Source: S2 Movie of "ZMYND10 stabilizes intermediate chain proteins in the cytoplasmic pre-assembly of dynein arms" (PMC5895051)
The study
The authors made mice lacking Zmynd10, which encodes a cytoplasmic protein expressed in ciliated cells. Mutations in the human gene cause primary ciliary dyskinesia, a disorder of motile cilia, but what the protein does was poorly understood. They examine the mutant mice, their cilia and the proteins that ZMYND10 binds.

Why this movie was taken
It is the mutant half of a pair; S1 Movie shows a wild-type mouse. The brain of a Zmynd10-/- mouse at postnatal day 16 was removed and cut into 150 µm sagittal vibratome slices, and the ependymal cilia of the third ventricle were filmed with a 63x phase-contrast objective. The image is greyscale, a single panel, with no fluorescent marker and no labels. Movies were acquired at 100 frames per second; the file has 364 frames, but its playback speed relative to real time is not stated. No clock or scale bar is visible in the first and last frames.

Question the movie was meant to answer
Do the ependymal cilia move in a brain slice without Zmynd10, and if so, how?

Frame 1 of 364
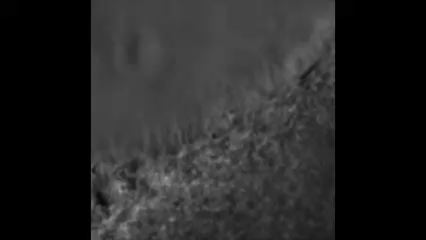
The ependymal cells lining the third ventricle form a multiciliated epithelium, and here they carry cilia despite lacking Zmynd10: fine, upright processes stand in tufts along the tissue edge and project into the fluid-filled lumen, with granular brain tissue beneath. Phase contrast reveals them only by refractive index, so individual axonemes are barely resolved.

In a healthy ventricle, each cell's tuft of motile cilia beats many times per second. Outer and inner dynein arms, ATP-driven motors on the nine doublet microtubules, slide neighbouring doublets, and the axoneme's linkages turn that sliding into bending. Coordinated strokes move cerebrospinal fluid along the wall. Dynein arms are pre-assembled in the cytoplasm with the help of chaperones and dedicated assembly factors. Work on human patients links ZMYND10 loss to missing dynein arms, so a cytoplasmic protein could plausibly control motility without being part of the cilium.

The experiment therefore separates building a cilium from powering it. The visible tufts argue that ciliogenesis does not strictly need Zmynd10, though this view cannot show normal number, length or ultrastructure. Most resolvable cilia point roughly away from the surface, but a single frame cannot distinguish paralysed cilia from beating ones caught mid-stroke; later frames must decide that.

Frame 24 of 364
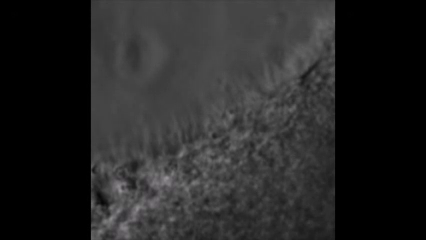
The cilia hold still over this interval: the same tufts keep their position, spacing and tilt, and no shaft swings through a power or recovery stroke. They look longer and finer only because the compressed image sharpens, so this is not growth. If file frames match the 100-per-second acquisition, about 0.23 s passed. Wild-type ependymal cilia typically complete several beats in that time, and neighbours would rarely all return to the same pose at once. This weakens the mid-stroke reading of the first frame and favours paralysis.

The blurred body in the lumen also stays put, which fits absent local flow, though it may be attached or stuck.

The likely cause is too few working dynein arms: without them, doublets cannot slide, and the axoneme stands as a passive, elastic rod. The movie shows immobility, not missing motors, and slice damage or ATP depletion could also stop beating. The wild-type slice and axonemal ultrastructure would help separate these.

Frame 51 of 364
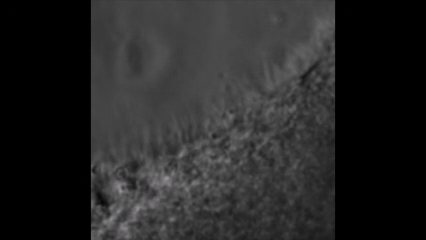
The ependymal cilia remain motionless: tufts all along the ventricular wall keep the same tilt and spacing throughout this interval, with no stroke and no visible twitching. At the acquisition rate this adds about 0.27 s, making roughly half a second of stillness. That fits loss of axonemal force generation better than a brief pause, and large, slow or uncoordinated beating should also have shown as changing poses. Very small tip vibrations could escape this resolution.

The lumen is not completely still. The large body begins to tilt and move toward the wall, by about a sixth of a visible cilium's length, which weakens the earlier suggestion that it is stuck. A small particle just beyond the ciliary tips goes the other way, obliquely away from the wall by about a fifth of a cilium's length. Opposite courses are hard to get from one current along the wall, so passive jostling, residual bath drift or settling explains this better than cilia-driven flow. The fluid probably remains mobile, then, and the cilia are not pumping it. Whether dynein arms are missing still cannot be read from motion alone.

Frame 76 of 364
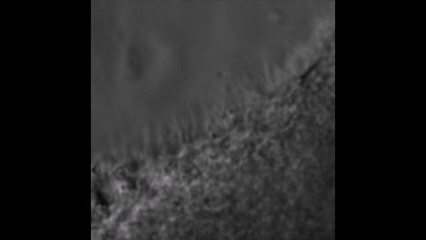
The ependymal cilia are still not beating: through this further quarter second or so, about three-quarters of a second in all at the acquisition rate, the tufts keep the same tilt and spacing, including at positions sampled every 40 to 50 ms. Normal ependymal cilia often beat at 10 Hz or more, so successive samples should catch different phases of the stroke. The unchanged poses along the wall make intermittent or out-of-phase beating less likely, although tiny tip vibrations remain below what this view resolves.

The lumen fluid stays mobile but undirected. Two small particles shift slightly away from the wall, while the large body's dark centre moves a little toward it. Coordinated strokes should carry neighbouring particles along the epithelium, so Brownian jostling, rotation or weak bath drift is more probable. The cilia do not visibly sway with these motions, consistent with anchored, elastic axonemes in nearly still fluid, whatever has stopped their motors.

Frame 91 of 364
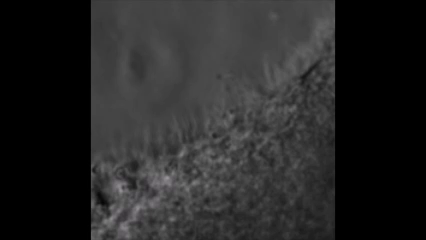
The ependymal cilia stay immobile for another 0.15 s or so, bringing the stillness to about 0.9 s at the acquisition rate. The tufts keep their tilt and spacing in every phase sampled, so neither a stroke nor an occasional twitch has appeared at this resolution.

The lumen gives the more useful evidence. The large body keeps creeping toward the wall, while the small particle just beyond the ciliary tips, which had moved away from the wall, now slips slightly back toward it. The more distant particle barely shifts. A reversal within a fraction of a second is hard to reconcile with steady ciliary pumping, and neither approach follows the epithelium. Brownian jostling of the small particle, with slow settling or bath drift of the larger body, is more likely. The ependymal surface therefore seems to act as a passive boundary, although these few particles cannot rule out very weak flow.

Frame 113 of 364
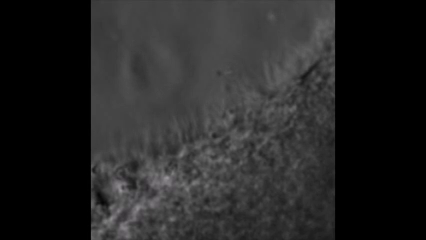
The ependymal cilia still show no beat, and stillness now exceeds 1.1 s at the acquisition rate. Over the latest 0.22 s the tufts keep their bases, spacing and tilt; their shafts look a little fainter at the end, but without any change of pose, so this is loss of image detail rather than bending. A wild-type tuft would typically have gone through two or more strokes.

The small particle just beyond the ciliary tips holds its place at first, then moves obliquely, as far along the wall as away from it, and stalls. Each component is about a tenth of a visible cilium's length, so this more than undoes its earlier approach. Meanwhile the large body's dark core lengthens, tilts and moves about a sixth of a cilium's length toward the wall, probably because an out-of-focus cell or piece of debris is slowly turning as it drifts. Such mismatched motion again suggests thermal jostling plus weak drift rather than ciliary transport. The particle's excursion close to the tips, with no accompanying ciliary stroke, also argues that its movement is not driven by the tuft beneath it.

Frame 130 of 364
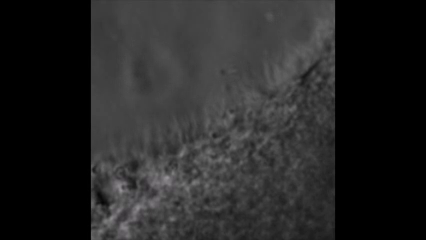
The ependymal cilia remain immobile, now for about 1.3 s at the acquisition rate: tufts keep their bases, tilt and spacing throughout, with no stroke or slow sway.

The lumen offers a fairer test of pumping this time, because the small particle just beyond the ciliary tips shifts mainly along the wall, covering roughly a tenth of a visible cilium's length, mostly late in the interval. By itself that could look like weak ciliary transport. However, no tuft beneath it moves, the more distant particle slips slightly the opposite way, and the large body's core moves about twice as far, straight toward the wall. Ciliary flow in wild-type ventricles is typically much faster and sustained in one direction. Thermal jostling, perhaps with slight bath drift, remains the likelier cause.

If the axonemes lack working dynein arms, they would stand passively like this as fluid shifts past them, though the movie still cannot identify the missing component.

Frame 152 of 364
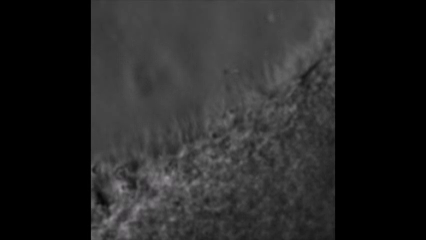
The ependymal cilia remain immobile for a further 0.22 s, reaching about 1.5 s at the acquisition rate. Tufts keep the same bases, tilt and spacing in every phase sampled, without even a passive sway.

The lumen contents now share some direction. The large body's core travels toward the wall by roughly 0.4 of a visible cilium's length, its fastest drift so far, and a second dark lobe darkens beside the first, probably as the body turns or changes depth. The more distant particle eases slightly the same way, while the small particle near the ciliary tips shifts mostly along the wall, by about a tenth of a cilium's length. This gives weak bath drift or settling more weight than thermal jostling alone. The small particle covers its distance in one short step midway and then holds, although compression may exaggerate its abruptness. A single step, with no stroke in the cilia beneath, does not resemble sustained ciliary transport. The axonemes probably lack the motor force to bend, but they are stiff and anchored enough to hold their pose in such slow fluid.

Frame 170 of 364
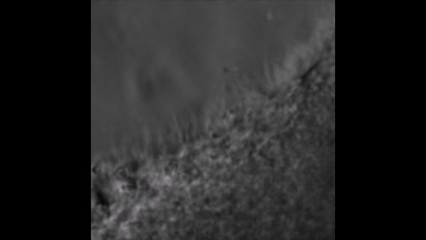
The ependymal cilia remain immobile for another 0.18 s, about 1.7 s in all at the acquisition rate: tufts keep their bases, tilt and spacing, and no stroke appears in any phase sampled.

The lumen contents diverge again, so the earlier shift of weight toward a shared bath drift now looks weaker. The small particle near the ciliary tips moves away from the wall early, by roughly a tenth of a visible cilium's length, then largely holds. The more distant particle reverses its earlier approach and shifts away only late. Meanwhile the large body's core creeps steadily toward the wall. Thermal jostling of the small particles, with separate settling or slow rotation of the body, probably explains this better than one current. Beating cilia would instead carry neighbouring objects along the epithelium. The result still fits axonemes without effective dynein force, but cannot show which motor component is missing.

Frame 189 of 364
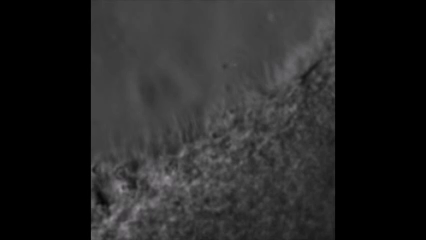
The ependymal cilia are still not beating after another 0.19 s, which makes about 1.9 s at the acquisition rate. The tufts keep their bases, spacing and tilt. Their shafts become slightly crisper late on without bending, so this is image detail rather than movement.

The small particle beyond the tips moves away from the wall for a second interval running, by about a tenth of a visible cilium's length, mostly early, before nearly stalling. The large body's core meanwhile creeps toward the wall, and the distant particle eases slightly that way. The small particle's repeated outward shift leaves room for a weak local current as well as thermal jostling. The body is out of focus and probably at another depth, so it need not feel the same flow. Neither object is carried along the epithelium, and the tufts do not sway, so ciliary pumping remains unlikely. Axonemes lacking effective dynein force still fit best, though stillness alone cannot show this.

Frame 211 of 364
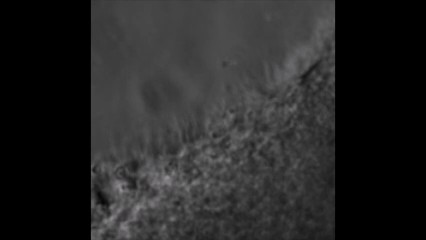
The ependymal cilia remain immobile for another 0.22 s, about 2.1 s in all at the acquisition rate, and the tufts keep their bases, spacing and tilt without a stroke or twitch.

The distant particle now shifts mainly along the wall midway through, then holds. The small particle near the ciliary tips waits until late and edges away from the wall for a third interval, with any along-wall component opposite to the distant one. One ciliary current should carry both the same way, so thermal jostling, perhaps with weak local drift, remains likelier.

The large body's core keeps creeping toward the epithelium. As its edge nears the level of the tips, the tufts neither bend nor sway; it is probably at another depth and has not touched them. The cilia still behave as passive, anchored rods, consistent with axonemes lacking effective dynein force.

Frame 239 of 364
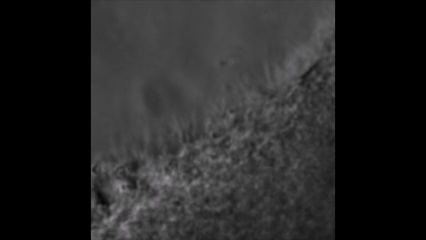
The ependymal cilia remain immobile for another 0.28 s, about 2.4 s in all at the acquisition rate. The splayed tuft and its neighbours keep their bases, spacing and tilt in every phase sampled. Wild-type cilia beating at 10 Hz or more would have fitted in over twenty strokes by now, so a short rest between bouts of beating is increasingly unlikely, although a longer arrest remains possible.

The small particle beyond the tips barely moves at first, takes one small step midway, obliquely away from the wall, and then nearly holds. The large body's core instead eases gradually toward the wall. The distant particle fades, perhaps drifting out of focus, though lost image detail could also hide it. Slow, mismatched movement still fits thermal jostling and weak drift or settling, with no sign of ciliary pumping. The axonemes probably cannot generate bending force, but whether their dynein arms are missing needs ultrastructure or protein staining.

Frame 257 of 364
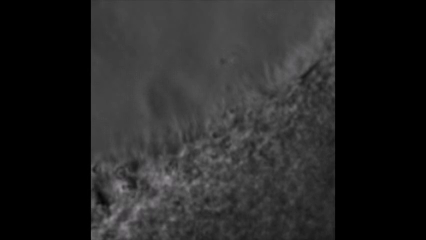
The ependymal cilia remain immobile for another 0.18 s, about 2.6 s in all at the acquisition rate. The splayed tuft and its neighbours keep their bases, spacing and tilt in every phase sampled, with neither a stroke nor a twitch.

The large body continues its steady, oblique creep toward the wall, and its blurred lower margin now lies close to the splayed tuft's tips in projection. The cilia do not bend or sway, so it is probably passing at another depth, or moving too slowly for its fluid drag to deflect these anchored shafts.

The small particle beyond the tips holds its place at first, then eases away from the wall late, by less than a tenth of a visible cilium's length. These opposed, slow movements again argue against a shared ciliary current. Axonemes unable to generate bending force still explain the stillness best, but its molecular cause is not visible here.

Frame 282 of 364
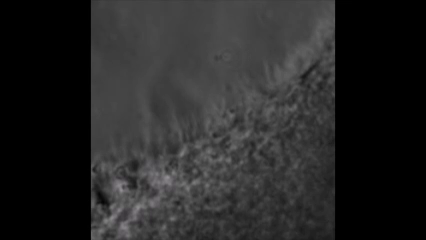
The ependymal cilia remain immobile for another 0.25 s, about 2.8 s in all at the acquisition rate, their bases and tilt unchanged as the large body continues to creep toward the wall. One shaft in the splayed tuft appears to extend farther into the lumen, but this happens as the body's blurred lobes and pale bands overlap the tips in projection. Altered phase contrast explains it better than growth, which would be far too slow.

The small particle beyond the tips moves obliquely away from the wall by roughly a sixth to a fifth of a visible cilium's length, mostly late. The pale spot that has long sat beside it sharpens into a ring and shifts with it, while the dark spot resolves into two lobes. The two have kept nearly the same spacing through earlier intervals, so they are probably attached, or one refractile object changing focus, rather than separate tracers in a shared current. The particle and the body still move in opposed directions, and no cilium strokes beneath them, so ciliary pumping remains unlikely, and axonemes without effective dynein force still fit.

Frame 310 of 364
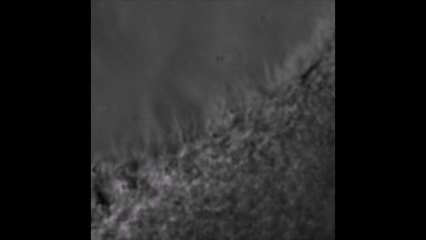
The ependymal cilia remain immobile for another 0.28 s, about 3.1 s in all at the acquisition rate. The splayed tuft keeps its bases, spacing and tilt while the large body's blurred core moves farther toward the wall and overlaps more of the shafts in projection. Sustained overlap without bending makes a separate depth likelier than contact. The core also loses contrast, probably as the body rotates or leaves focus, and the upper part of the shaft that had seemed to lengthen becomes fainter with it, supporting an optical cause.

The small particle beyond the tips hardly travels. Its two dark lobes swap strength, which makes it seem to approach its ring, while the ring itself shifts only slightly; this looks like one object turning or changing focus. A second small particle sharpens beyond the tips of the neighbouring tuft, probably coming into focus, and moves about a tenth of a visible cilium's length along the wall in the direction opposite to the first particle's small shift. With no strokes beneath either, the axonemes still behave as passive rods, consistent with missing dynein force but not proof of missing dynein arms.

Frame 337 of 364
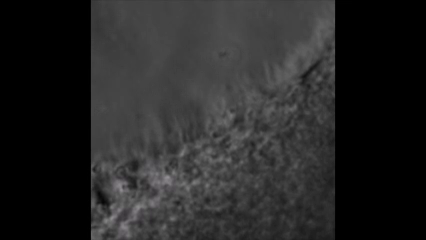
The ependymal cilia remain immobile for another 0.27 s, about 3.4 s in all at the acquisition rate. The splayed tuft keeps its bases, spacing and tilt as the large body's dark lobes move farther toward the wall, by more than a third of a visible cilium's length, over the shafts in projection, and lose contrast. A pale band beside the tuft now looks longer, but it lies along the body's blurred margin, so changing phase contrast explains it better than a bending or growing cilium. The body is probably leaving focus at another depth.

The small particle beyond the tips moves obliquely, more along the wall than away from it, by up to about a sixth of a cilium's length, fastest at the end, and its ring fades as it goes. The second particle, near the neighbouring tuft, shifts about a tenth of a cilium's length in the same direction along the wall. Two separate particles moving alike give a weak local current some weight. With no strokes beneath them, that current is unlikely to be ciliary. Axonemes without effective dynein force still fit best.

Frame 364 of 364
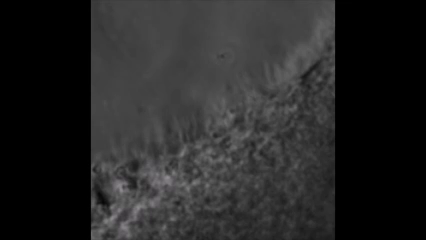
The ependymal cilia remain immobile to the end, about 3.6 s in all at the acquisition rate, with no resolvable stroke or twitch; at 10 Hz, wild-type cilia would have made more than thirty strokes. As the large body's shadow fades, the splayed tuft's shafts show through with their bases and tilt unchanged, supporting passage at another depth without pushing them.

The small particle beyond the tips barely moves at first, then slips late toward the wall by less than a tenth of a visible cilium's length, against its earlier outward drift. The faint ring now seems to surround it, so it is probably an out-of-focus halo. The second particle, just beyond the neighbouring tuft's tips, instead moves obliquely along and away from the wall by about a quarter of a cilium's length. The two no longer move together, and the tufts stay still beneath both, so a shared ciliary current remains unlikely.

Cilia can therefore form without Zmynd10, but these do not beat. Loss of effective dynein arms is the likely cause, but this movie cannot confirm it: wild-type slices would test for preparation damage, and axonemal ultrastructure would test for missing motors.

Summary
Ependymal cells lining the third ventricle normally move cerebrospinal fluid with tufts of motile cilia. Axonemal dyneins use ATP to slide doublet microtubules, and the axoneme converts sliding into rapid beating. In this Zmynd10-/- slice, the cells bear ciliary tufts, but the tufts keep their bases, spacing and tilt from the first frame to the last. That is about 3.6 s if file frames match the 100-per-second acquisition, time for more than thirty strokes at 10 Hz.

The lumen fluid is not frozen. From about 0.3 s to 3.4 s a large, out-of-focus body travels almost straight toward the wall, by about two and a half visible cilium lengths; its shadow overlaps one tuft from about 2.8 s and fades by the end without the shafts bending. From about 0.2 s, a small particle beyond the tips moves net outward and along the wall, with pauses and reversals. A second small particle appears near the tips of another tuft late on and makes its largest shift in the last quarter second. None moves with a ciliary stroke. The cilia behave as passive, anchored rods, probably because they lack effective dynein force.

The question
The ependymal cilia in this field do not visibly move: there is no stroke, twitch or slow sway. The movie answers this clearly for resolvable beating. Brightness along the tufts fluctuates no more than in the non-ciliated tissue beneath, and no beat frequency stands out. In the wild-type movie the same measurement finds beat-like peaks between about 23 and 44 Hz, at the same assumed frame rate. Published rat ependymal cilia beat at about 28 Hz at 30°C and 36 Hz at 37°C (PMC3555703). Very small tip vibrations could escape detection.

It only partly answers whether losing Zmynd10 causes the arrest. The beating wild-type slice argues against a general preparation failure, but does not exclude damage to this slice. An independent study of Zmynd10 mutant mice also found ependymal cilia of normal number and length that failed to move, and tracheal cilia without outer and inner dynein arms (PMC6044906). This movie itself does not show whether dynein arms are missing.

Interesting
1. The small particle moves about 0.6 of a cilium's length away from the wall and half a length along it between frames 91 and 364, while the large body approaches. Over this longer span, persistent drift looks likelier than thermal jostling alone, perhaps with different currents at different depths. In the wild-type movie a particle near the wall crosses about three-tenths of the field in 0.4 s, whereas the body here needs nearly 3 s for a similar distance. Confidence: moderate for drift, low for its source. Test: track many beads through focus, with and without live tissue.

2. No residual twitching appears. In other cilia, losing outer arms alone often leaves slow or weak beating, so both arm types may be affected here, as reported for tracheal cilia of Zmynd10 mutants (PMC6044906). Confidence: moderate, since ATP loss could look the same. Test: electron microscopy of ependymal axonemes, inner- and outer-arm staining, and ATP reactivation of permeabilised cilia.

3. Neighbouring shafts share a similar lean, roughly 10° to 30° from perpendicular to the wall. Some tissue polarity may survive without beating, although slicing, weak drift or viewing angle could produce it. Confidence: low. Test: compare basal-foot orientation and rotational polarity in mutant and wild-type whole mounts.

